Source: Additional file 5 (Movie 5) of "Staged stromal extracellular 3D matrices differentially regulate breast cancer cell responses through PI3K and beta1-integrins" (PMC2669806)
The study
The authors grow human breast epithelial cell lines on 2D surfaces or inside 3D extracellular matrices laid down by mouse fibroblasts, which are then removed. "Control" (early) matrix comes from NIH-3T3 cells and "tumor-associated" (TA, late) matrix from fibroblasts of mouse squamous cell carcinomas. They compare cell shape and movement, with or without inhibitors.

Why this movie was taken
It gives one example field per condition for MDA-MB-231 cells (tumorigenic, invasive line) in TA matrix. Transmitted light, wide-field, no fluorescent marker. Four panels: top left, untreated (3D-TA); top right, 10 nM Wortmannin, a PI3K inhibitor (wt10); bottom left, 50 μg/ml mAb13, an antibody that blocks beta1-integrin function; bottom right, both. Cells were cultured overnight with the treatments before filming. Described as six hours, one image every 10 min; the file has 28 frames rather than the 37 expected, so exact frame times are unsure, and no clock is printed. Scale bar 120 µm.

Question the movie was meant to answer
How do the shape and movement of these cells in TA matrix compare across the four conditions?

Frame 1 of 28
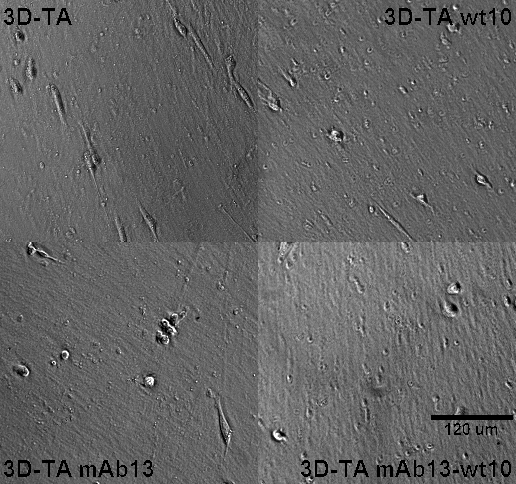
MDA-MB-231 breast cancer cells are sitting in a fibrous matrix left behind by tumor-associated fibroblasts, and the fine parallel striations running through every panel are probably its aligned fibers. In such matrices, cells typically grip fibronectin and collagen through integrins, many containing the beta1 subunit. Adhesions along a fiber let actomyosin stretch the cell into a spindle and pull it forward, while PI3K makes PIP3 at the membrane, which supports protrusion, polarity and survival signaling. mAb13 holds beta1-integrin in an inactive form and wortmannin blocks PI3K, so the panels ask whether shape and movement need the grip, the signal, or both.

The drugs have already acted overnight, so this frame shows an adapted state rather than the onset. Most untreated cells are long, slender spindles sharing one axis, as expected from contact guidance, but three near the left edge are short and compact, so a compact shape alone is not a drug effect. With wortmannin, one cell keeps a thin spindle, but others are compact with short tails. With mAb13, round, refractile cells, some clustered, sit beside two that remain elongated, so loss of spread shape is incomplete. With both, the few clear cells are mostly rounded, suggesting weak attachment, though mitosis or death could look similar. These are small single fields, and movement cannot be judged yet.

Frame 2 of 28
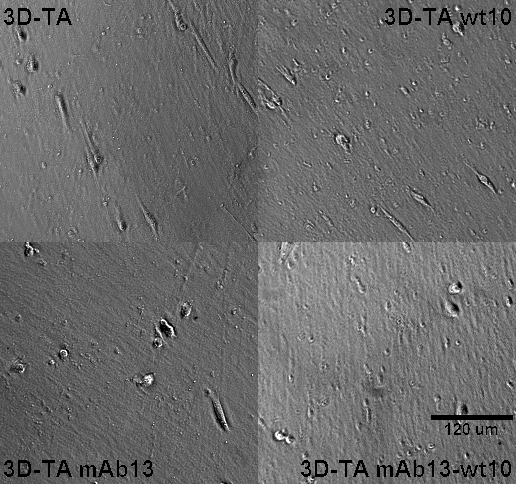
With PI3K inhibited, the cells can still elongate: the two compact, short-tailed cells in the wortmannin panel have stretched into bipolar spindles along the matrix axis. This corrects my earlier reading, as their compactness was a passing phase rather than a settled drug effect. Protrusion and adhesion at both ends probably persist here, through residual PI3K activity or other routes to Rac and actin.

With beta1-integrin blocked, elongation looks harder to hold. The elongated cell at the top has pulled in to a compact body, and the remaining spindle has lost its lower tail, as expected if actomyosin tension outpulls weakened adhesions. The cluster has loosened and changed outline, so these cells remain contractile and active, though with little net travel.

Most untreated spindles keep their shape and shift only slightly, but the left one of the lowest pair has shortened to a compact body with a small tail, so contraction without inhibitors can shorten a cell too. Under both inhibitors most cells stay round and in place; one now appears as two touching round bodies, which could be division, a large bleb or a neighbour coming into view.

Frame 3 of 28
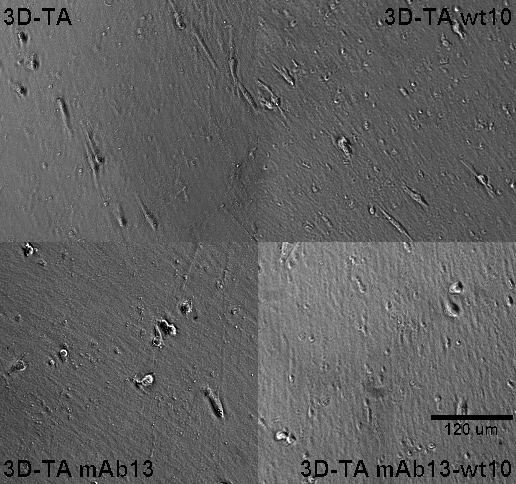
With PI3K inhibited, at least one cell is now crawling along the matrix axis, so this dose has not abolished the adhesion and contraction cycle. The middle spindle near the bottom of the wortmannin panel advances its upper end and pulls in its lower end even further, shifting roughly 5–10 µm and shortening. Its neighbour to the right shifts a few µm the same way. The compact cell mid-panel becomes more drawn out, with a faint process along the fibers.

With beta1-integrin blocked, the large spindle has pulled in about 20 µm of its lower end while its upper end barely advances. That is mostly shortening, probably contraction releasing weakly held adhesions, but it leaves the body 10–15 µm further up. Other cells in this panel still bend, send out short processes and shift a few µm, so their protrusive machinery works.

In the untreated panel, the upper right spindle now shows a longer thin process along its axis, though focus could add to this. Under both inhibitors, the round cells only change outline slightly, and the touching pair remains unresolved.

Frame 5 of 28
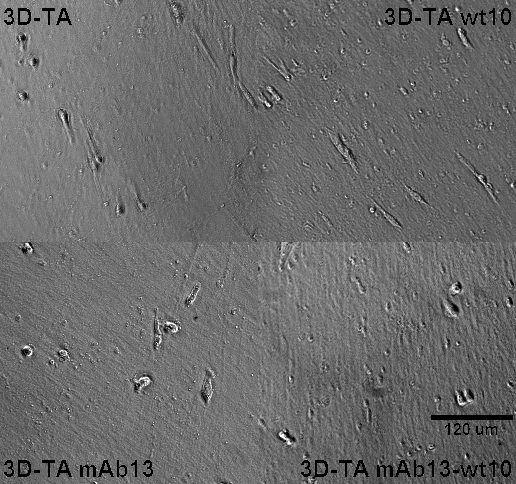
Beta1-integrin-blocked cells can re-spread and travel. In the mAb13 panel, the large spindle collapsed to a compact body, then re-extended 25–30 µm further up at a new angle. Two clustered or rounded neighbours became spindles, while the cell at the far left rounded up. Other integrins could supply the grip, as could incomplete block; in other work MDA-MB-231 cells carry alpha-v, including alpha-v-beta5, besides high beta1 (PMC3146943). These new spindles lie across the striations, suggesting weaker fiber guidance.

Untreated cells now crawl while keeping their form: one moves up its axis about 25 µm, another moves down 10–15 µm, each body following its thin process. The matrix probably sets the axis, and each cell its own direction.

With PI3K inhibited, the mid-panel compact cell stretches to roughly 75 µm, and its right-hand neighbour also lengthens.

Under both inhibitors, most cells stay put, but one dim elongated cell is replaced by two compact bodies, either division or retraction. Most changes came in the last step, where cells in every panel moved further than in the steps on either side, so an image is probably missing there.

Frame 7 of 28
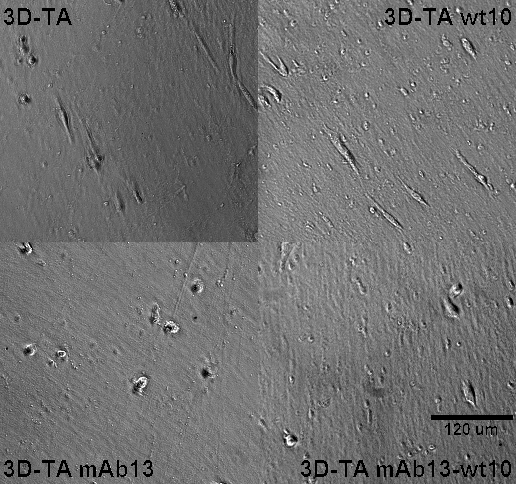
With beta1-integrin blocked, elongation is proving short-lived: all three spindles in the mAb13 panel have collapsed again. The upper one rounded up first; the lower one contracted to a compact body, and the one beside the round neighbour shortened from about 60 to 30 µm. Each collapse left the body 15–25 µm further up the panel, so the cells are not simply recoiling in place. Whatever other adhesions allowed spreading probably hold at the leading end while actomyosin tension strips the rest, turning the loss of shape into travel.

Under both inhibitors, the two compact bodies have resolved into one spindle of about 35 µm along the striations. This makes my earlier division reading less likely and a lobed single cell more likely, and shows that even double-inhibited cells can spread.

PI3K-inhibited cells remain elongated. The upper right cell shifts about 15 µm along the axis, while the far-right spindle withdraws its lower end.

Untreated cells remodel without rounding. The upper left cell stops its downward crawl and its blunt upper end, until now the rear, narrows into a process, so its polarity is probably reversing; the lower pair keeps moving up its axis by 10–15 µm.

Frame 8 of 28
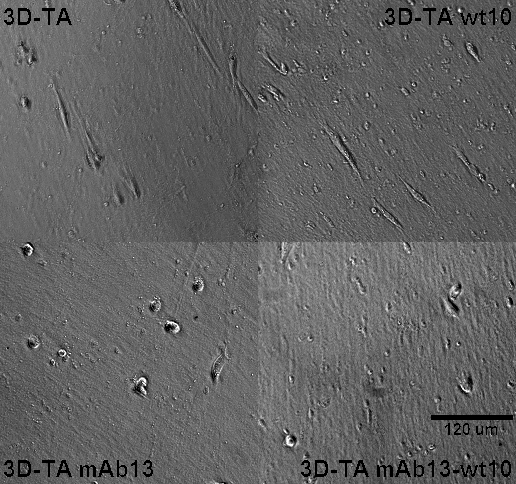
Beta1-integrin-blocked cells continue to cycle between spreading and recoil: the lower right cell in the mAb13 panel, compact one frame ago, has re-extended into a spindle of roughly 60 µm, again across the striations. Its neighbours stay round, and the elongated one in the upper pair has rounded too, so the cells cycle independently. Residual or other integrins probably provide this temporary grip.

Under both inhibitors, the spindle has already pulled back into a compact, curved body, so its spreading was also short-lived.

With PI3K inhibited, spindles persist and remodel at their ends. The lower middle cell withdraws its upper tail by about 10 µm while its lower end stays put; its right-hand neighbour extends its lower tip by 10–15 µm.

Untreated cells make larger changes along their axes: the upper left cell lengthens its upper process by about 25 µm, and the upper right one loses some 30 µm of its process, probably tail release, though focus could contribute. In both panels without mAb13, ends detach without the cell rounding up, consistent with beta1 adhesions holding the rest against contraction.

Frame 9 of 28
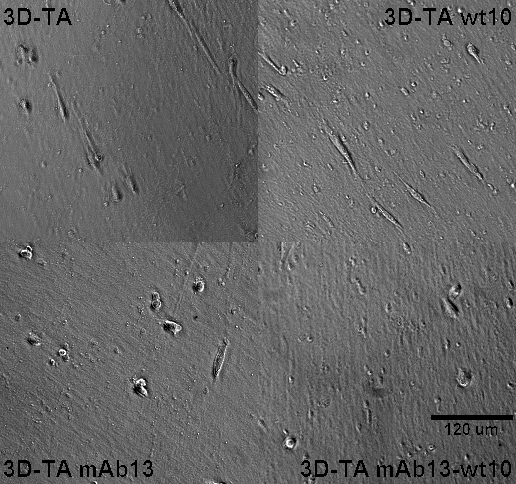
Beta1-integrin-blocked cells are protruding again. In the mAb13 panel, the spindle that re-extended last time stays about 60 µm long, becomes slimmer and straighter, and advances about 10 µm, so its grip is holding against contraction for now. Several rounded neighbours turn irregular: one of the central pair lengthens and the other forms a short pointed process, while the far-left cell loses its round outline. Actin-driven protrusion evidently continues, probably through other integrins or residual beta1 function, though these neighbours make no clear travel.

With PI3K inhibited, the lower middle cell re-extends the upper process it had just withdrawn, by roughly 10 µm along the fibers, while its body stays put. Its earlier withdrawal was therefore probing, not a committed turn.

The untreated upper left cell draws in its lower tail by about 20 µm as its body edges upward, consistent with rear release during crawling.

Under both inhibitors, the upper pair barely changes, but the lower right body becomes rounder while moving about 10 µm up the striations.

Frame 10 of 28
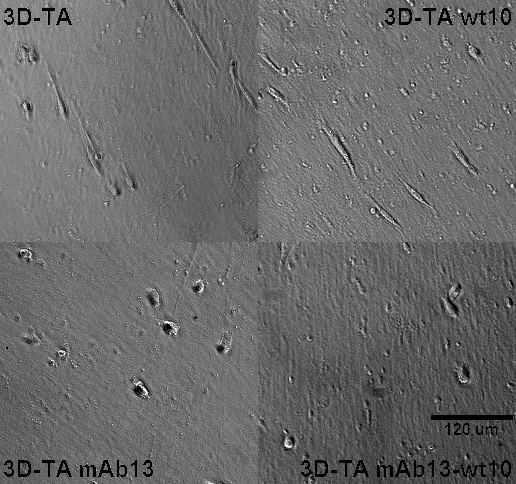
With beta1-integrin blocked, the rear grip that was holding one frame ago has failed, and the cell moves forward. The slim lower right spindle in the mAb13 panel has collapsed from about 60 to 30 µm, pulling in its lower end by 35–40 µm while its upper end advances about 10 µm and becomes broad and ragged. Contraction probably released weak rear adhesions while the upper end stayed anchored, carrying the body some 20 µm in the direction it was already going. This is a crawling step, with the loss of spindle form as its cost. Nearby, one of the central pair is smoother and broader, and the other more compact.

The untreated upper left cell extends its upper process by about 15 µm along its axis without losing its spindle form, continuing the advance that followed its tail withdrawal.

With PI3K inhibited, the far-right spindle shortens and shifts roughly 5–10 µm upward, while one near the panel's left edge shifts about 10 µm the opposite way, so cells still choose their own direction.

Under both inhibitors, only the lower right body changes, becoming slightly longer with an irregular upper edge as it creeps about 5 µm further up.

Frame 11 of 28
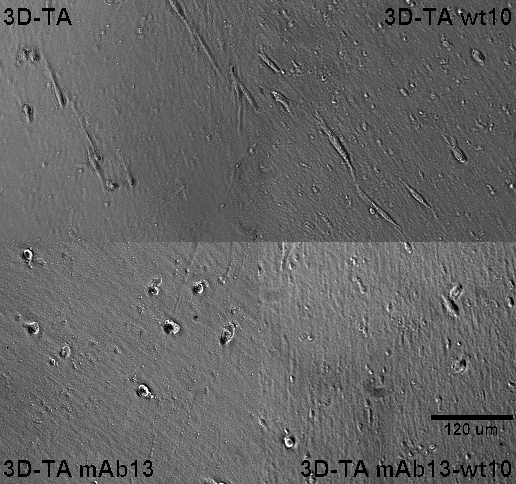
The untreated upper left cell now completes a crawling step: its rear end advances about 15–20 µm and its body follows the process it had extended, with the spindle kept intact. Front adhesions probably hold while contraction frees the rear, turning contractile force into travel along the fibers.

PI3K inhibition gives mixed behavior. Two central spindles lengthen their upper processes by roughly 10–15 µm, but the far-right cell pulls in its lower end by about 25 µm, leaving a rounded body with a thin upper tail, and the upper right cell loses its short tail and becomes oval. This tempers my earlier view that ends detach here without rounding; active beta1-integrin does not guarantee a spindle.

With beta1-integrin blocked, the left cell rounds up and a central one contracts to a small body with a short projection, while the ragged right cell becomes smoother and more elongated; all three end 10–20 µm further up.

Under both inhibitors, the lower right body moves another 10–15 µm in the same direction and turns irregular, possibly by blebbing, so it is advancing step by step without a spindle.

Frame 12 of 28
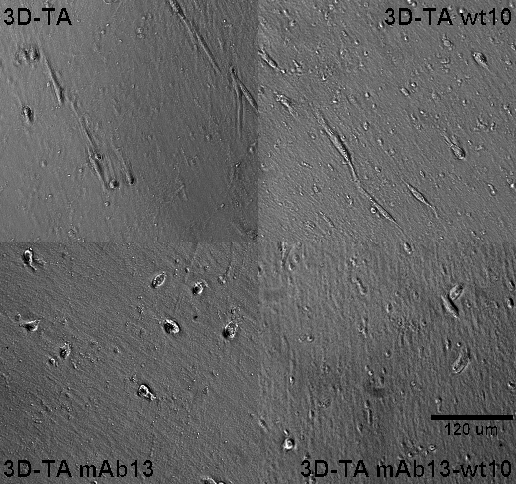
Even with both beta1-integrin and PI3K inhibited, the lower right cell elongates again, from roughly 25 to 40 µm, into a smooth, slightly curved body tilted from the striations. Its ragged outline one frame ago was therefore more likely the start of spreading than blebbing, as I suggested. Other integrins or incomplete inhibition probably give it some grip. The other cells in this panel barely change.

With beta1-integrin blocked, shape cycling continues out of step. The far-left cell, just rounded, flattens into a pointed form with short processes, while a central one takes in its projection and becomes a smooth oval, its body shifting about 10–15 µm. The right-hand cell shortens again, leaving a ragged upper edge, so recoil still follows extension.

With PI3K inhibited, the long spindles hold, with end shifts of only about 5 µm, and the upper right oval cell regrows a short tail along the fibers, so its rounding was at least partly reversible. The untreated upper left cell brings its rear forward only another 5 µm or so, intact as a spindle.

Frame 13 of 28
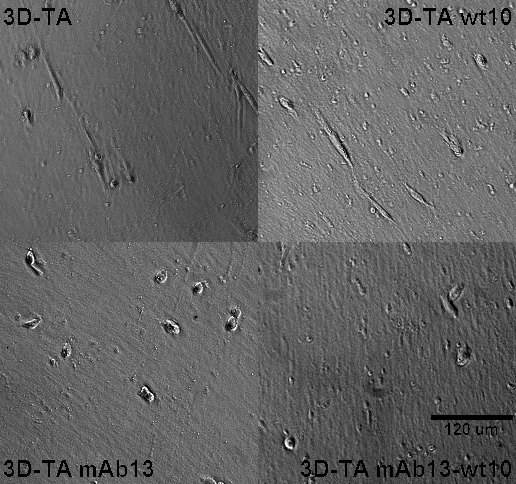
With PI3K inhibited, spindle ends still work independently. The central cell in the wortmannin panel pulls in its lower tail by about 15 µm while its upper end stays put, and the cell below extends its upper process a similar distance into the vacated stretch, its body following only about 5 µm. They may share a fiber track. Both the right-hand spindle and the left-edge cell withdraw lower tails, while the far-right cell becomes ragged, so protrusion and release persist without much travel.

With beta1-integrin blocked, the upper left cell extends a process of about 20 µm downward, but the lower central cell draws in its projection. The right-hand cell's ragged upper edge becomes a rounded lobe, possibly a large bleb or a constricted part of the body, as it shifts about 15 µm upward; division is not established.

Under both inhibitors, the lower right cell loses its smooth elongated form and becomes irregular again as its lower end comes up about 10 µm. That spreading was brief too, but it ended in a step forward rather than a return.

The untreated upper left cell edges its rear forward another 5 µm or so, still a spindle.

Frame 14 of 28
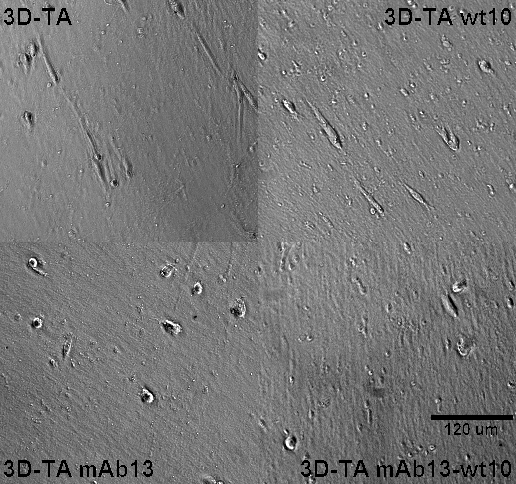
PI3K-inhibited cells can complete crawling steps, so this weakens last frame's impression of probing without much travel. The central wortmannin spindle advances its tapered upper end by roughly 15 µm and brings its lower end up by 25–30 µm, leaving a broad, blunt rear. Contraction has probably broken the rear adhesions while the front held. The cell below withdraws its lower tail by about 20 µm without advancing its front, so it only shortens. The far-right cell shifts about 10 µm the same way behind a forked front, perhaps gripping two fiber tracks.

The untreated upper left cell makes a similar step of about 20 µm, its spindle intact.

With beta1-integrin blocked, the far-left and lower central cells round up, but a small left-hand cell that had been round stretches to about 35 µm across the striations. The right-hand cell's lobe merges into one ragged body that moves 15–20 µm further up, favoring a bleb or constriction over division.

Under both inhibitors, the lower right cell advances another 10–15 µm. The upper member of the touching pair contracts to a compact body and draws away from its elongated neighbor, which stays in place; they now look like two separate cells.

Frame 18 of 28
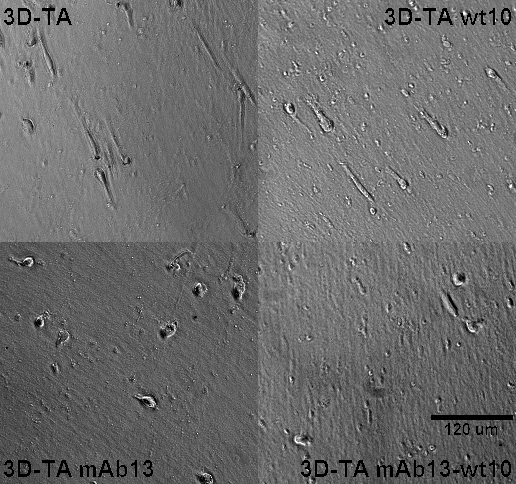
PI3K-inhibited cells are now crawling persistently along the fibers, so their motility machinery is largely working. Four wortmannin-treated cells advance in the same direction past stationary matrix particles, while the upper right cell moves about 15 µm the opposite way and the left-edge one puts out a tail that way, so the fibers set the axis but not the direction. One of the four moves 25–30 µm at both ends with its spindle intact. Its right-hand neighbour creeps forward first, then abruptly pulls in most of its lower tail, as expected when contraction breaks rear adhesions. The fork-fronted cell merges into a single elongated front and advances, while the central cell's rear comes up about 30 µm behind a ragged front. Residual PI3K activity could contribute, since wortmannin is unstable in culture medium.

Under both inhibitors, the lower right cell travels a further 30–35 µm while mostly compact. With beta1-integrin blocked, the right-hand cell similarly advances about 30 µm; others re-form short, curved processes without lasting spindles. Weak, transient adhesion probably permits this compact movement.

Untreated spindles stay elongated, and the right member of the lower group draws out a long process along its axis.

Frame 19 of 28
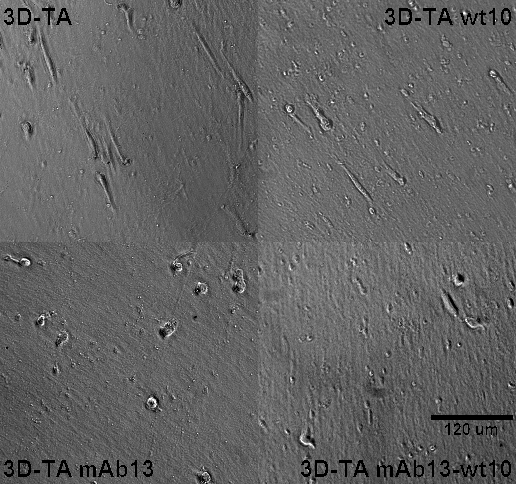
Spread shape again proves fragile with beta1-integrin blocked: the isolated cell low in the mAb13 panel loses its pointed process and becomes a round, refractile body in one step, with only a small projection left. Contraction outpulling weak adhesions probably explains this, given the earlier cycles, though mitotic rounding is not excluded. The upper cell rounds its body too but keeps a thin curved process, so some contacts survive.

Under both inhibitors, protrusion continues. The isolated lower left cell extends a tapered process of about 20 µm along the striations, and the cell that travelled earlier flattens from a compact body into a longer, curved one.

With PI3K inhibited, the right-hand spindle advances about 10–15 µm at both ends, front and rear still coordinated. Its neighbours advance less, and the far-right cell barely moves.

The untreated upper right cell shows an upper process about 25–30 µm longer along its axis, partly perhaps from focus, while the lowest cell creeps a few µm the opposite way.

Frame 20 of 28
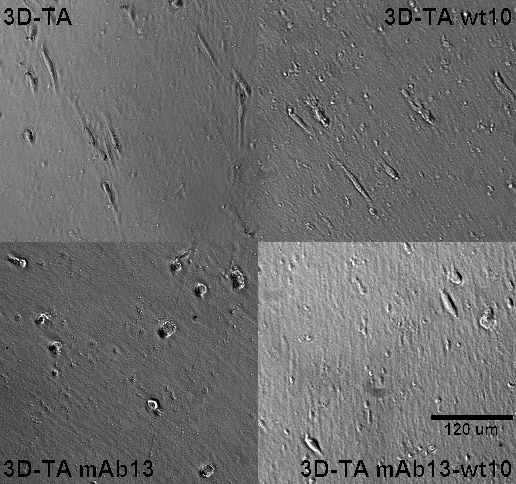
With both inhibitors, spread shape is again brief. The curved cell that had just flattened rounds into a ragged, refractile body and shifts about 20 µm, while the lower left cell draws in its tapered process and becomes a short, smooth spindle tilted from the striations. Contraction probably wins over the few adhesions left. The elongated cell between them keeps its shape and place, so the response varies between cells.

With PI3K inhibited, contact with the fibers recovers. Two round-headed cells, far left and far right, flatten into slender spindles; the lower middle one lengthens its upper process, and the right-hand one continues its advance by 10–15 µm at both ends.

Untreated cells rearrange too. The upper left cell, which had been crawling upward, now shifts about 15 µm down its axis with its spindle intact, a clean reversal of direction. The upper right cell loses about 30–40 µm of its upper process, undoing last frame's extension (focus may contribute), and the lowest moves 10–15 µm down its axis, still elongated.

With beta1-integrin blocked, the round lower cell stays single, leaving recoil or mitosis undecided; a left-hand neighbour becomes rounder.

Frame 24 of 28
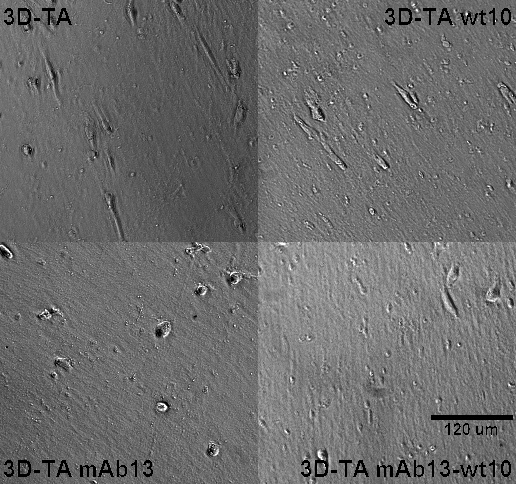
PI3K-inhibited cells now travel persistently along the fibers. The lower middle cell reaches a long thin process to the tip of its left neighbour, then draws its rear up roughly 60 µm in stages, the largest pulls coming late. Meanwhile the neighbour creeps about 10–15 µm toward it, so they meet end to end, probably on one fiber track. The two cells to their right also advance, one bringing its rear forward about 30 µm. This dose clearly spares rear release.

Beta1-blocked cells move too, but without stable spindles. The lowest shifts some 30 µm while compact, and the upper one briefly becomes a spindle before turning ragged and branched. The isolated round cell drifts 10–15 µm without dividing; recoil or mitotic arrest remains possible.

Under both inhibitors, the right-hand compact cell advances about 35 µm up the striations and, like the cell beside it, forms a tapered end, whereas the lower left cell shortens and rounds up.

Among untreated cells, the lowest lengthens and moves down its axis, and the upper left one continues downward. The overlapping right-hand pair separates: the lower loses its long tail, and the upper contracts into a ragged, compact body, showing that spindles can collapse without any inhibitor.

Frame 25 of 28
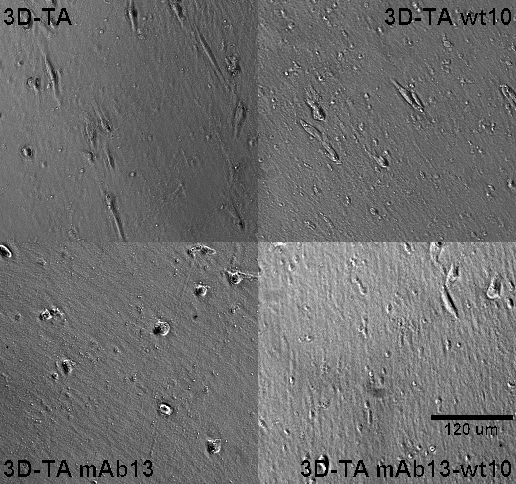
PI3K-inhibited cells keep working adhesions at both ends. The pair that met end to end in the wortmannin panel now draws together: each cell pulls in its outer end by about 10–12 µm while the thin junction stays roughly in place. Contraction is probably releasing both rears while the fronts hold on the shared track, perhaps also through a cell–cell contact. Their right-hand neighbour keeps its body still and puts out a thin process along the fibers, opposite its blunt end, while the upper right cell lengthens by about 15 µm.

With beta1-integrin blocked, the central cell rounds further and a left-hand cell contracts, while the lowest spreads into a broad, cornered form, so cycling continues. The round cell drifts 5–10 µm, still single.

Under both inhibitors, a cell at the upper edge extends a tapered process into view along the striations, and the far-right cell smooths into a teardrop, so fiber-guided protrusion persists.

Untreated cells barely shift, though the lower cell of the separated right-hand pair regrows a tail along its axis.

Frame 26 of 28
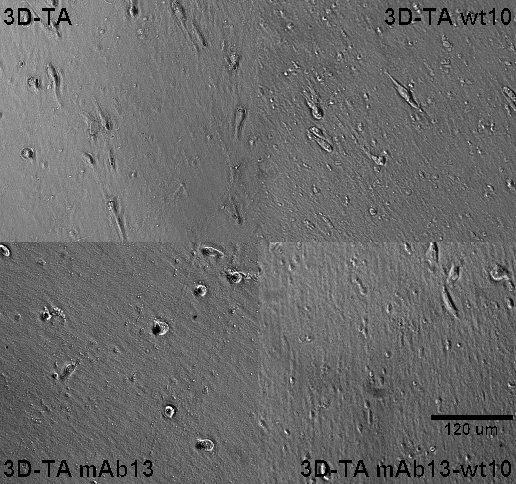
Contraction outpaces protrusion in all four panels, but adhesion decides what is left afterwards. In the wortmannin panel, the pair that met end to end pulls in both outer ends, shrinking from about 85 to 50 µm, and the cells now lie overlapped or side by side. Rear release has probably drawn them alongside each other on a shared track; neither has visibly turned away, and neither has passed. Meanwhile the upper right cell extends its upper process by 15–20 µm along the fibers.

Untreated cells also retract yet mostly stay elongated: the long upper right spindle draws in some 60–70 µm of its lower end and becomes a short spindle, and the upper left cell draws its upper end down 15–20 µm, continuing its downward course. The lower cell of the right-hand pair keeps its tail.

With beta1-integrin blocked, the lowest cell rounds from its cornered form and shifts 10–15 µm, while a left-hand neighbour becomes a short spindle across the striations.

Under both inhibitors, tapered ends withdraw and the far-right teardrop becomes a hooked, compact body about 20 µm further up, so the tapered front was brief but the advance was kept. The lower spindle holds.

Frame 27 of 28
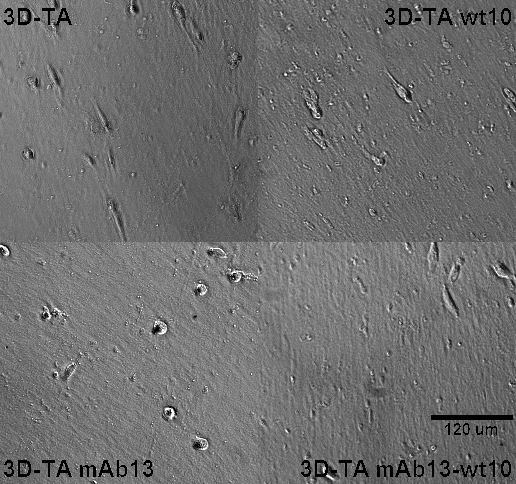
With both beta1-integrin and PI3K inhibited, cells spread again soon after retracting. The cell at the upper edge lengthens its lower end by roughly 10 µm along the striations, its neighbour draws out a slim tilted end, and the far-right hooked body opens into a short oblique spindle. The lower spindle holds. Rather than being abolished, elongation here is intermittent, probably supported by other integrins or incomplete inhibition.

With beta1-integrin blocked alone, the balance tips toward rounding: the central cell becomes a sphere, the lowest rounds further while shifting 5–10 µm, and the left-hand spindle persists.

With PI3K inhibited, the upper right cell withdraws about 20 µm of its lower process while its upper end stays anchored, its body edging upward, so rear release continues. The overlapped pair becomes ragged, still without separating.

Among untreated cells, the right member of the middle pair extends its lower end by about 10 µm, straightening into a slimmer spindle; the upper left barely moves.

